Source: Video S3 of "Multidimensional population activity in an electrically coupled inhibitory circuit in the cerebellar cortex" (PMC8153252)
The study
The authors use random-access 3D two-photon microscopy to record many Golgi cells, the main inhibitory interneurons of the cerebellar input layer, at once in awake, head-fixed adult mice that are free to run on a wheel and to whisk.

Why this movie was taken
It is a methods example of patch imaging with real-time 3D movement correction, done by tracking a red fluorescent bead. GlyT2-Cre mice were injected with a Cre-dependent virus carrying the calcium sensor GCaMP6f (shown in greyscale, brighter when calcium rises). Top: a 5 × 5 montage of 25 simultaneously imaged patches in Crus I, each 15 × 23 µm and placed on a Golgi cell soma; neighbouring tiles are not necessarily neighbours in the tissue. Bottom: locomotion trace, with a moving red bar marking the current time. Acquired at 22 Hz, stated playback 1×. No clock is printed, and the bar under the trace is unlabelled.

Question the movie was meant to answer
Can individual somata be followed in their patches while the mouse is free to move, and how does their fluorescence vary over time and with locomotion?

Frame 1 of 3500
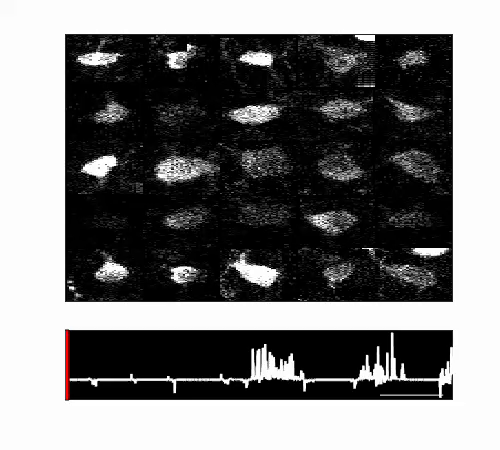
These somata are Golgi cells of Crus I, the inhibitory interneurons that set how readily granule cells pass mossy fibre signals on to the rest of the cerebellar cortex. From other work, mossy fibres and granule cell axons excite them, Purkinje cells and other interneurons are among the candidates for inhibiting them, and gap junctions couple neighbouring Golgi cells. They release GABA, and many also glycine, onto granule cell dendrites in the glomeruli. They also fire spontaneously, so GCaMP6f here reports slow rises and falls around a working baseline rather than single spikes. The experiment asks whether these cells rise and fall together or individually as the mouse rests and runs.

At the start the mouse is essentially still: the cursor sits on a flat stretch of the locomotion trace, well before the first sustained bout. All the cells are sampled in one state, yet some somata are nearly saturated and others barely visible. That spread probably mixes sensor expression, depth and resting calcium, so one frame cannot rank their activity; each cell's later change is the useful measure. The brightest may hide further rises. Several somata are oval or tapered, and a few show the stump of a process, probably a dendrite.

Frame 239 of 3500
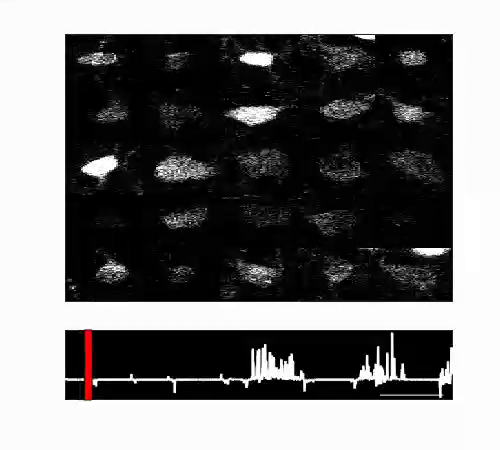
Many of these Golgi cells first raise their calcium and then lower it while the mouse stays at rest, so their activity is not fixed by locomotion alone. Over the first 2–5 s, with the locomotion trace flat, several somata brighten by about 15–40%, among them the fourth and second somata of the third row and the first of the bottom row. Two small somata start bright and only fall. Most cells then fade together until about 10 s, many to half of their peak or less. The timing differs: one large bottom-row soma with a short process stays bright for about 5 s and then dims. The last top-row and fourth second-row somata hold nearly steady, and the saturated ones cannot be judged.

GCaMP6f signals fall within about a second once calcium drops, so a decline this long probably reflects firing that slows over seconds rather than the tail of one burst. Less mossy fibre or granule cell drive, or more inhibition, shared unequally across cells, could do this. Whisking or arousal may contribute, including to the early rise, but neither is shown. The somata keep their place and outline, which argues against sideways movement. The rise before the fall makes bleaching a poor sole explanation, though slight focus drift remains possible.

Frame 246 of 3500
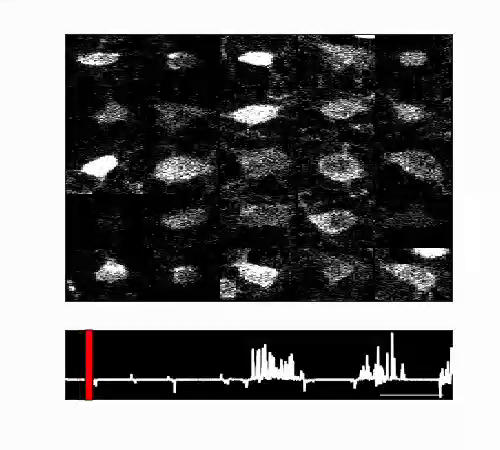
Most Golgi cells now brighten together within about a third of a second, far faster than their earlier decline, which suggests a shared excitatory input or a release from inhibition. The clearest rises are in a round soma whose GCaMP6f forms a ring around a darker centre, probably the nucleus, a tapered soma below it with a similar dark centre, and two large bottom-row somata that had faded; each of these roughly doubles or more. The last somata of the top two rows hardly change and no readable cell clearly dims, so the response is broad but unequal; the saturated cells remain unreadable.

A burst of mossy fibre or granule cell input could raise calcium this fast, and gap junctions might help align the cells. The mouse is not yet running. If the cursor's centre marks the current time, the next small deflection in the locomotion trace is still about 1 s away, so arousal, whisking or posture change may drive the cells before the wheel moves. Recovery makes bleaching an unlikely cause of the earlier fading. Background also rises in many patches, as neuropil calcium would, though a small focus change or video compression may exaggerate the effect.

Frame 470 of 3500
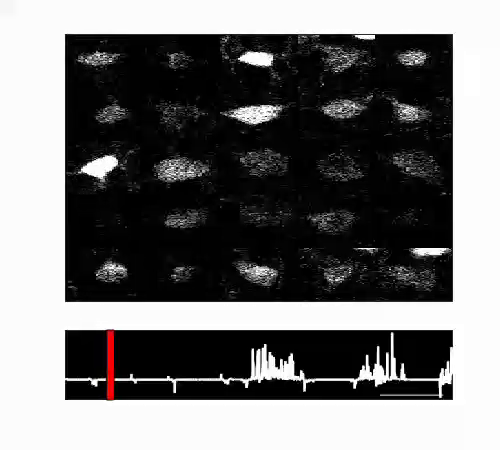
The Golgi cells answer in two phases and then let their calcium fall for about 7 s as the mouse rests. After the initial step, many dip for about a second, then climb again to a second peak 2–4 s after the step, higher than the first in nearly every readable cell. The ring-shaped and tapered somata peak at about 2.5–3 s, the large middle bottom-row soma stays near saturation, and the second soma of the third row and the one below it peak 1–4 s later. Even the last somata of the top two rows, which ignored the step, rise and fall here. The very bright second-row soma briefly dips as others brighten, so a common fluctuation is overlaid by each cell's own course.

The second peak coincides with a small downward deflection in the locomotion trace, whereas the first step came about a second before it. Slight movement probably adds drive to a response that arousal, whisking or posture change may have begun. The decline follows on a flat stretch.

The fall outlasts GCaMP6f decay, suggesting that drive is withdrawn gradually or inhibition builds. Background fades too, which could be neuropil calcium or a focus change, though the staggered peaks argue against a uniform loss of signal.

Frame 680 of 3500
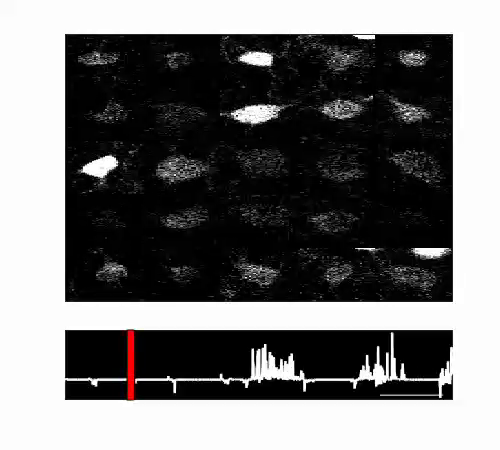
The Golgi cell population settles toward a low calcium state while the mouse rests, with the earlier fall slowing over about 9.5 s. Most readable cells take part, losing roughly 10–50% of their remaining signal: the first somata of the top two rows, the second soma of the third row and the large middle bottom-row soma lose most, largely in the first 6 s. The fourth bottom-row soma and the last somata of the top two rows lose less. The very bright soma in the second row and its neighbour, the fourth, show no net loss, so the decline is broad but not uniform.

With little movement, mossy fibre and granule cell drive is probably low, leaving spontaneous firing and ongoing inhibition to set calcium near baseline. No second shared surge appears along the flat trace. The cursor has just reached another small deflection without a clear population rise, though its width of about 3 s hides the exact timing. The somata keep their positions; slow bleaching could add to the fading, but the cells that hold steady argue against it as the only cause.

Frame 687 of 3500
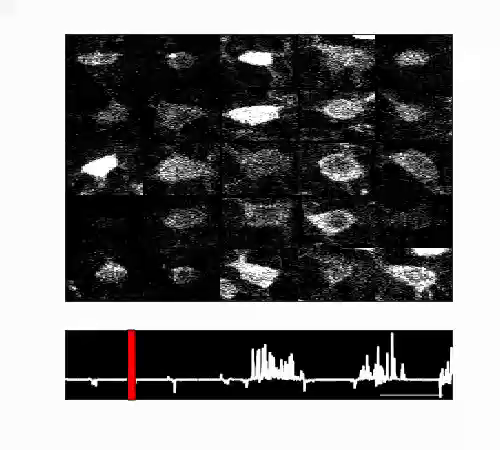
Most Golgi cells raise their calcium together again, with the main step over within about 0.3 s. The ring-shaped soma, the tapered one below it and two large bottom-row somata brighten most, roughly two- to fourfold. The second somata of the third and fourth rows rise by about a third to a half, and the last somata of the top two rows hardly change. The ring-shaped and tapered cells also rose strongly in the earlier surge, so they may share an input or respond more readily to it.

Near-synchronous mossy fibre or granule cell drive probably starts this, perhaps aided by gap junctions. The mouse is not running, but if the cursor's centre marks the current time, a small upward deflection in the locomotion trace coincides with the step to within about half a second. A brief movement, or arousal that accompanies it, could therefore be involved.

Background also brightens, consistent with neuropil calcium, though an axial shift or compression could exaggerate the step.

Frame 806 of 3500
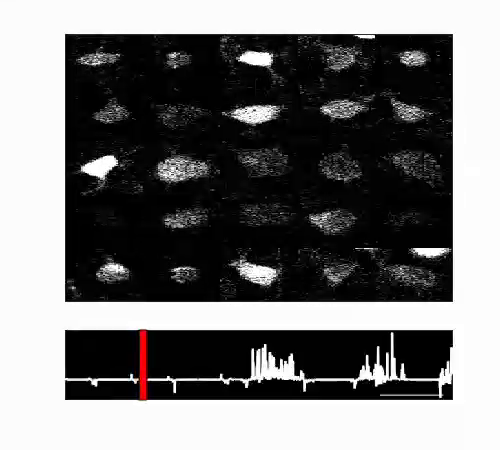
The shared Golgi cell surge breaks up over about 5 s, with each cell following its own course. The last bottom-row soma loses much of its GCaMP6f signal in about 1.5 s and the ring-shaped soma dims over 3–4 s. The tapered soma holds, brightens again at about 3 s and then fades, while the large mid-bottom-row soma brightens further and stays high for several seconds. The two small crescent-shaped somata climb for about 2 s after the step before falling. The third-row soma two places from the ring-shaped one peaks late, at 3–4 s, and the one below it dips, then recovers. Opposite trends argue against bleaching or uniform focus drift. A brief common excitation probably fades while local input, inhibition and firing properties shape each tail; the background fades too, as neuropil calcium would.

The cursor has now uncovered a small up-then-down deflection. If its centre marks the current time, the upward part coincided with the surge, and the downward part, 1–2 s later, came just before or with the later peaks. The first surge had a similar late peak beside a downward deflection, so wheel movement, or whisking and arousal that go with it, may drive both phases.

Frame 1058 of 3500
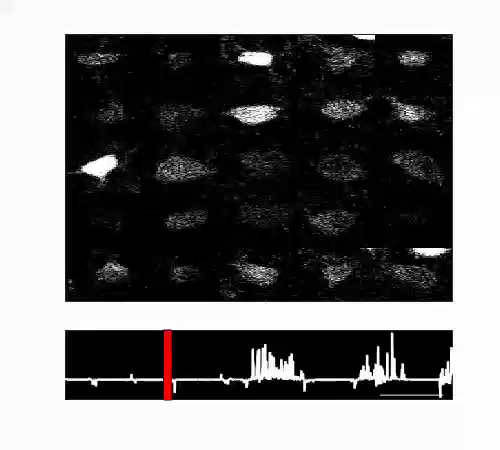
The Golgi cells let their raised calcium run down over about 11 s of rest, and the cells that held longest after the surge now join the decline. The large mid-bottom-row soma loses most of its GCaMP6f brightness in the first 4–6 s and then levels off at a moderate signal. The third-row soma that had been rising as others fell now fades more gradually, as does the first soma of the top row, while the bright second-row soma dims only late. The tapered bottom-row soma and the last second-row soma show little net loss.

These staggered declines probably reflect firing returning to its spontaneous rate at different speeds as excitatory drive wanes; lingering inhibition could contribute. Bleaching or a focus change may add to the late, widespread dimming, but neither readily explains the fast-then-flat course. The trace stays flat until the cursor reaches another small deflection, where no clear population surge is yet visible.

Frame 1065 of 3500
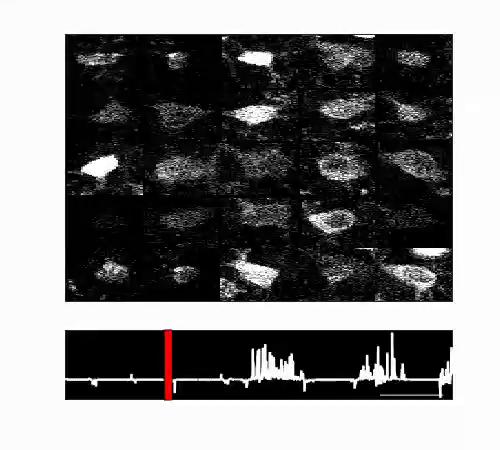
Most Golgi cells raise their calcium together for a third time, with the step nearly complete in about 0.3 s. The ring-shaped soma, the tapered one below it and the middle and last bottom-row somata brighten most, as in the previous surge, ending the slow decline. The second soma of the third row rises by nearly half, while the last somata of the top two rows again barely change. That repeat suggests a recurring input, probably a brief mossy fibre or granule cell volley, reaching some cells more strongly or finding them more responsive.

Sustained running has not begun. If the cursor's centre marks current time, a small upward deflection lies beneath it and coincides with the step, as in the second surge, so slight movement or arousal could accompany the volley. The larger downward deflection is still 2–3 s ahead.

Background also brightens, and cell edges and fine structures sharpen. Neuropil calcium could contribute, but so could a repeated small axial shift, which may exaggerate the step.

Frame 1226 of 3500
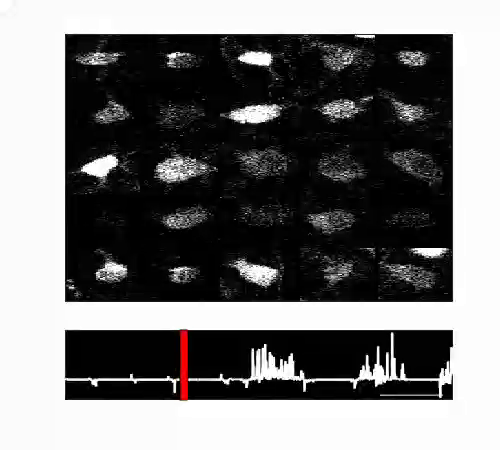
The Golgi cells follow the third surge with a second shared rise about 3 s later, then split into early and late fallers. The last bottom-row soma drops within 1.5 s, but it rebounds to nearly its first height as the larger downward deflection in the locomotion trace reaches the cursor's centre. The tapered, ring-shaped and fourth bottom-row somata and the fourth cells of the upper two rows rise at the same time, most of them above their first step. All then fade, the ring-shaped and last bottom-row cells furthest. The middle bottom-row soma stays near saturation for 2–4 s before partly dimming.

Meanwhile the second somata of the third and fourth rows climb steadily, and the bright second-row soma dips and then recovers late. The same third-row cell also peaked late last time, so this order is probably a property of the circuit: slower excitation, or release from inhibition as the early cells quieten, could explain it. A lasting focus offset could contribute, but staggered timing makes it a poor sole cause.

Two deflections and two population rises, about 3 s apart, strengthen the link between these surges and small movements, or the arousal and whisking that may go with them.

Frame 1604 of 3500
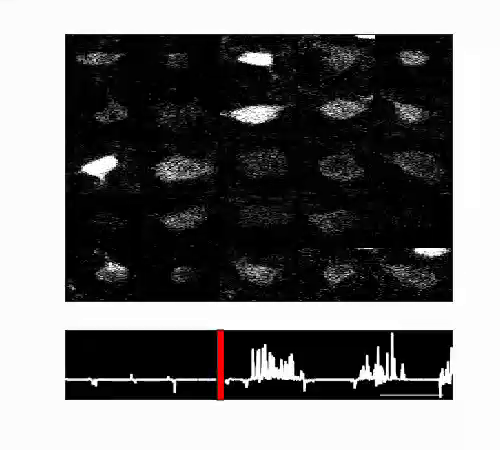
The Golgi cells spend this interval, about 17 s on a flat trace, returning to a low calcium state, and the late-rising group now falls too. The large middle bottom-row soma loses most of its GCaMP6f brightness in the first 3–6 s and then levels off. The second soma of the third row fades more slowly, over 9–10 s, and the first bottom-row soma loses half its signal over about as long; the second soma of the fourth row loses signal early and then steadies. The fourth and last somata of the second row keep about four fifths of theirs. This decelerating course suggests firing settling to each cell's spontaneous rate as excitation wanes, more than continuous bleaching, though some bleaching could contribute.

No population surge appears for about 24 s, longer than the 17–20 s between earlier surges, which weakens the case for a regular internal rhythm. It fits triggering by brief movements or arousal better. The cursor now covers the next small deflection, before sustained running, without a clear shared rise yet.

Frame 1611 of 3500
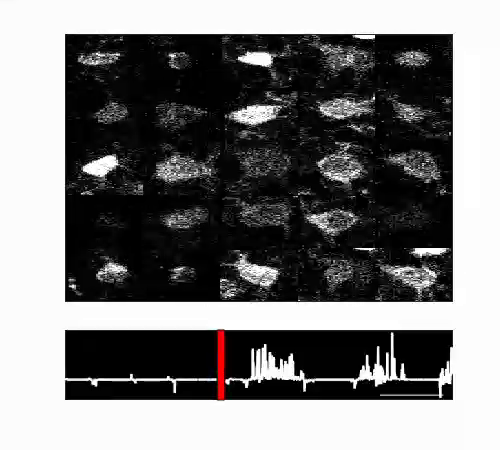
Most Golgi cells raise their calcium together for a fourth time, with the main step over within about 0.3 s. The ring-shaped soma, the tapered one below it and the middle and last bottom-row somata again brighten most, while the late-rising second somata of the third and fourth rows gain about a third and the last somata of the top two rows hardly change. This repeated pattern supports a brief shared excitation, probably mossy fibre or granule cell input, that recruits the same cells most strongly. The gap of about 24 s, after gaps of 17–20 s, argues further against a fixed internal rhythm.

Sustained running has not started. If the cursor's centre marks the current time, a small upward deflection coincides with the surge to within about half a second, so a slight movement probably accompanies it but cannot be placed before it.

Process stumps and background become clearer. Neuropil calcium could explain this, but a small axial shift at each twitch could add to it, so the step may overstate the calcium rise.

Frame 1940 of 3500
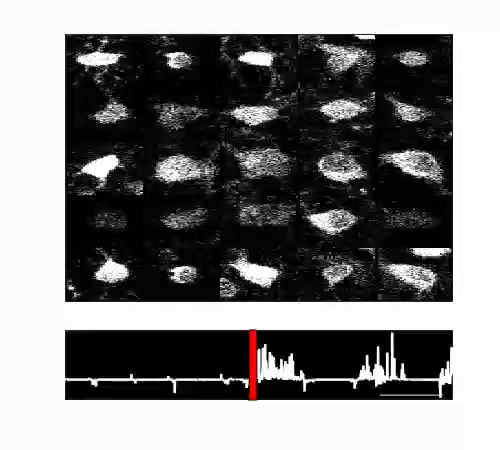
Golgi cells raise their calcium in two further waves as the mouse moves from rest toward its first sustained run. After the fourth step, most readable cells climb again to a second peak at 3–4 s, while a small downward deflection passes in the locomotion trace. Calcium then falls together, and the ring-shaped, tapered and last bottom-row somata reach a trough at about 8 s; the middle bottom-row soma dips briefly there too. From about 82 s most cells rise again over several seconds. The first top-row, last bottom-row and last third-row somata take a further step in the final 1–2 s, as the first large running peak passes.

If the cursor's centre marks current time, this last recovery starts about 5 s before that peak, close to a second small downward deflection. Arousal, whisking or posture changes could therefore recruit mossy fibre input early, with running adding drive to more cells; from other work, excitatory input to granule cells in lobule V rises as locomotion starts (PMC4499793). The bright second-row soma dims at about 87 s and then recovers, perhaps through inhibition, though axial movement could contribute.

The uncovered trace shows a small upward deflection at the fourth surge, strengthening its association with movement without showing which came first.

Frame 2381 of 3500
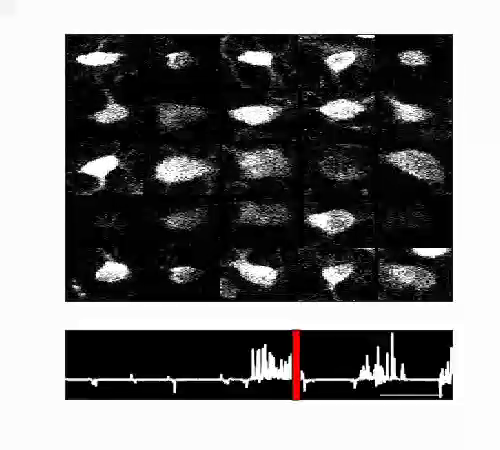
Golgi cells hold a shared high calcium state as the mouse runs through its first bout, about 20 s, while individual cells move in different directions within it. Nearly every readable soma stays well above its resting level, so running raises calcium across the population. On top of that, the ring-shaped soma loses much of its GCaMP6f signal within about 4 s, with brief rebounds, and ends low, though still about twice its resting brightness. The second soma of the fourth row sinks back close to rest. The last bottom-row soma stays bright for roughly 10 s and then fades unevenly, and the tapered cell and last third-row soma dim late. Meanwhile, the fourth bottom-row soma brightens over 3–7 s and stays high, the fourth top-row soma climbs less evenly, and the third second-row soma recovers quickly from its earlier dip.

The early loss in the ring-shaped cell resembles its decline after the twitches, so its response may mark the start of movement more than running itself. Adaptation, growing inhibition, or different mossy fibre inputs could separate the cells. Opposite trends argue against bleaching alone. Newly visible processes fit raised calcium in dendrites, though residual axial movement could contribute.

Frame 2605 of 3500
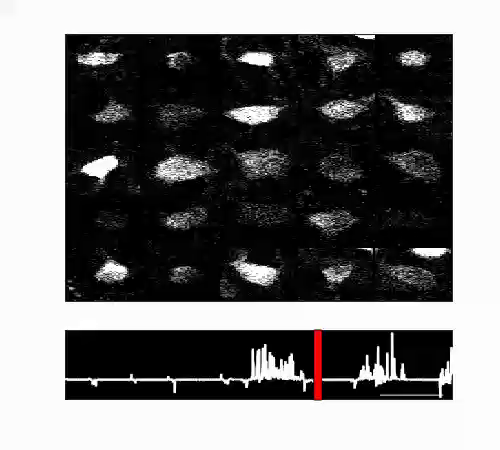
Much of the Golgi cell population lowers its calcium over about 10 s as the mouse stops running. The fourth somata of the top and bottom rows, which brightened during the run, lose much of their gain within about 5 s. The tapered soma and the fourth second-row soma fade more gradually, the last third-row soma falls in steps, and the first top-row soma dims mainly in the last few seconds. The middle bottom-row and third second-row somata stay bright, the last top-row soma fluctuates with little net loss, and the second soma of the fourth row, which faded during the run, brightens slightly. Loss of movement-related mossy fibre and granule cell drive probably lets firing fall, with lingering excitation or different inhibition producing the spread.

The ring-shaped soma nearly doubles by about 5 s, near the small closing deflections in the trace, then fades again. Its response after continued running had left it low supports sensitivity to brief movements or transitions. Process stumps fade and background darkens around then, so residual axial movement could contribute, although the later staggered declines fit changing calcium better.

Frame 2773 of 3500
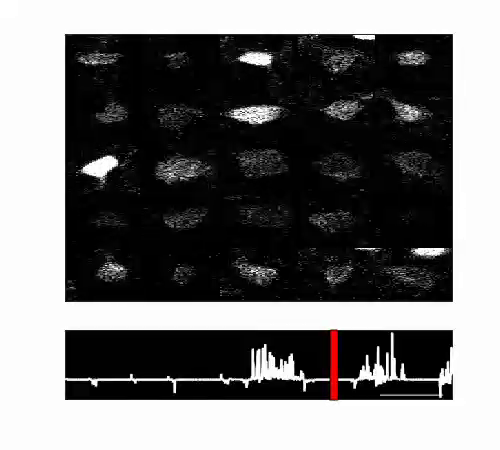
The Golgi cells keep running down their calcium over about 7.6 s of complete rest, and cells that stayed bright after the run now join the decline. The middle bottom-row soma holds for roughly the first second, then loses GCaMP6f signal steadily until it levels off at about 6 s, at little more than a third of its starting brightness. The fourth soma of the fourth row drops mainly in the first 2–3 s, while the second third-row soma starts to fade within 1–2 s and halves steadily by the end. The third second-row soma remains the slowest of the readable cells, losing only about a sixth.

These different delays probably reflect movement-related excitation waning at different rates, with each cell returning to its own spontaneous firing. Lingering inhibition could deepen the fall. The steady positions and staggered starts make a single focus shift unlikely, though bleaching may add to the widespread loss.

No shared surge interrupts the flat trace, which fits the earlier link between surges and small movements. The next deflection is still about 9 s away.

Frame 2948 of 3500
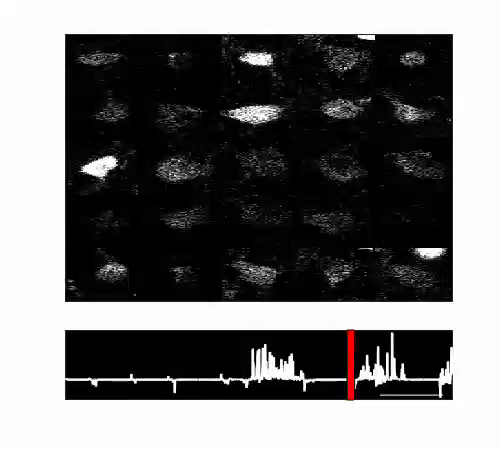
The Golgi cells have nearly finished their post-run decline and sit near a low resting calcium level for these 8 s. The second third-row soma and the tapered fourth-row soma lose a little more GCaMP6f signal, and the last somata of the top two rows, slower to fall, slip by a further 15–20%. The middle bottom-row soma nearly keeps the moderate level it had reached and the third second-row soma stays bright. With the wheel still, movement-related mossy fibre drive is probably low, leaving spontaneous firing to hold calcium near each cell's own baseline.

The population gives no rise in the last second: its calcium is at its lowest of the movie so far, and the sharper or smaller look of a few somata in the final moment is within the frame-to-frame flicker of the compressed image. If the cursor's centre marks the current time, the next downward deflection is only about 1 s away, so any arousal or muscle tensing that precedes movement has not yet shown itself in these cells.

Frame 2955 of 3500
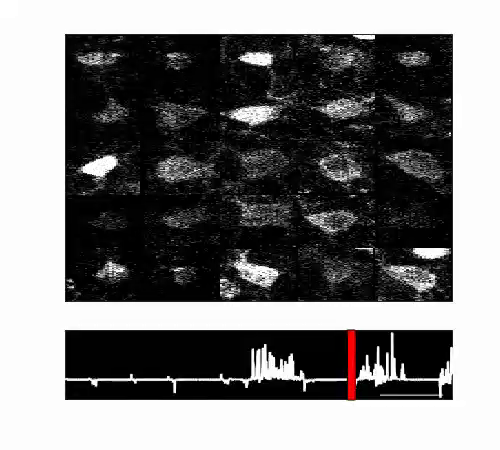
Most Golgi cells raise their calcium together for a fifth time, this time shortly before the second sustained run. The main step is over within about 0.3 s. The ring-shaped soma, the tapered one below it, the middle and last bottom-row somata and the last third-row soma again brighten most. The second third-row soma, slow to peak before, gains more than half, the fourth bottom-row soma rises modestly, and the last somata of the top two rows stay flat or slip slightly.

The same cells respond after a complete run and a long rest, so their strong recruitment is probably a lasting feature of their input or excitability. A near-synchronous mossy fibre or granule cell volley, perhaps aligned by gap junctions, would fit. If the cursor's centre marks the current time, the next clear deflection is slightly under 1 s away, so the surge appears to lead wheel movement, as the first surge did; arousal, whisking or posture change could come first.

Background and processes also sharpen, so neuropil calcium and axial movement may both contribute.

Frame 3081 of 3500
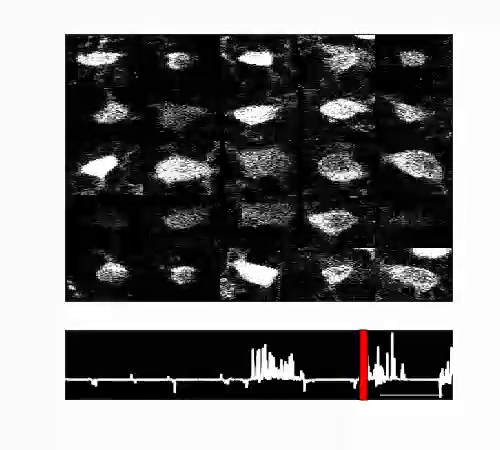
The Golgi cells pass from a brief shared surge into a broader, staggered recruitment as the second run begins, over about 6 s. The last bottom-row and ring-shaped somata lose GCaMP6f signal within about 3 s, while the tapered one largely holds and the middle bottom-row soma climbs early to near saturation. The second third-row soma rises steadily throughout. The first top-row soma peaks within 1 s of the surge, dims by a third, and then brightens again in the final 2–3 s along with the last third-row and fourth top-row somata, as the ring-shaped and last bottom-row cells rise again.

The first top-row and last third-row cells also made a further rise at the first run's onset, so running probably adds mossy fibre and granule cell drive beyond the initial volley. The fourth bottom-row soma gains only slowly after the surge and then nearly doubles in the last 2 s, again following movement more than the opening twitch.

The uncovered trace shows a small downward deflection roughly 1 s after the surge if the cursor's centre marks current time, so posture change or arousal may precede measurable wheel movement.

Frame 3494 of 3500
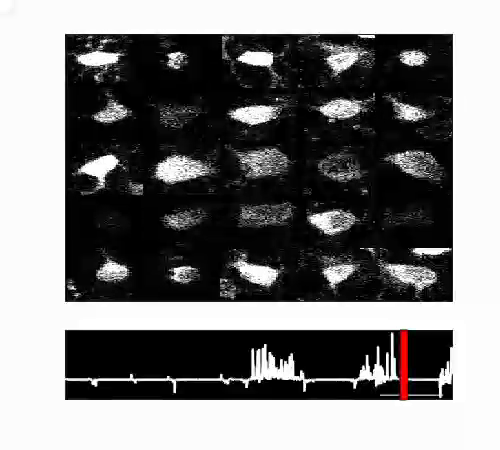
The Golgi cells again hold a high shared calcium state during the second run (about 19 s), and this time many dip together when the wheel slows. Most readable cells lose signal at about 144 s and again at about 156 s, shortly after the locomotion trace falls between running peaks. They largely recover as running resumes, the second time in the final 2 s with the last small peak. Movement-related mossy fibre and granule cell drive that follows running within a second or two would fit.

Several cells repeat their first-run course beneath these dips. The ring-shaped soma fades overall, but it rebounds near 145 s and declines mainly after 148 s, ending well below its start though above rest. The fourth bottom-row soma brightens early and stays high, and the last top-row soma climbs throughout much of the run. The last bottom-row soma fluctuates strongly and reaches its low only about 16 s in, before a sharp recovery. The tapered soma, which dimmed late in the first run, stays bright apart from the dips, so the repeat is not exact. Each cell's response probably reflects its own inputs and the inhibition it receives.

The somata remain trackable throughout. Visible processes fit raised dendritic calcium, though some axial movement may persist.

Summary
Golgi cells fire spontaneously and inhibit granule cells, so their GCaMP6f signal rises and falls around a working baseline. Here a large shared fluctuation, about three quarters of the variance across the 22 most readable somata, is overlaid on each cell's own course. At rest, many cells brightened briefly and then lost calcium by 10 s. Most then brightened together in fast steps at about 11, 31, 48, 73 and 134 s. Three steps coincided with a small upward locomotion deflection; the first and last came up to about 1 s before the wheel moved. After each of the first four steps a second shared peak followed 2–4 s later, near a downward deflection, before calcium ran down. During the first run (about 88–107 s) nearly all readable cells stayed above rest, while some faded and others brightened and held. Calcium then fell over 10–20 s of rest. The second run (about 138–158 s) repeated much of this pattern, with shared dips near 144 and 156 s when the wheel slowed. Mossy fibre and granule cell drive, shaped by inhibition, gap junctions and intrinsic firing, probably explains it, but the movie does not show these inputs.

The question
The movie answers the tracking part well. Individual somata keep their place and outline in their patches through two runs; averaged images of rest, surges and runs align to within about half a micrometre (compare frames 1604, 2605 and 3494). Small axial shifts are not excluded, because processes, background and edges sharpen at some movements, although neuropil and dendritic calcium would look similar. The fluorescence part is answered partly. Most cells rise with small movements (frames 680–687, 1063–1130, 1604–1611) and around running onset (frames 1800–1940, 2955–3081), fall at rest (frames 2605–2948) and stay raised during running, but within a run their courses differ and can be opposite (frames 1940–2381). Saturated somata, brightness values that are not calibrated, a wide cursor and the absence of whisking data limit timing and quantification.

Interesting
1. The ring-shaped third-row soma rises at twitches and run onsets but fades during running, while the fourth bottom-row soma brightens and holds in both runs. Golgi cells may range from transition to sustained responders. Moderately sure, with only two runs and a rebound of the ring-shaped cell in the second; test over many bouts with a calcium-independent reference signal.

2. The population rise has two phases at twitches, and the first phase can precede wheel movement by up to about 1 s (first and fifth surges). Arousal, whisking or posture may start it and movement may extend it. Fairly sure of the two phases, less of the lead, because the trace resolves only about half a second and small movements may not turn the wheel. Film whiskers, body and pupil alongside.

3. Calcium runs down over 10–20 s after movement, far slower than GCaMP6f decay, and staggered between cells. Yet many cells dip and recover within a few seconds at pauses inside the second run, so slow sensor kinetics alone cannot explain it. The slow, staggered decline is fairly certain, its cause is not: lingering arousal, slow receptors or intrinsic firing could each contribute, as could inhibition, most of which may come from outside the local interneurons (PMC4876488). Record pupil and whisking, longer baselines, and Golgi spikes electrically.

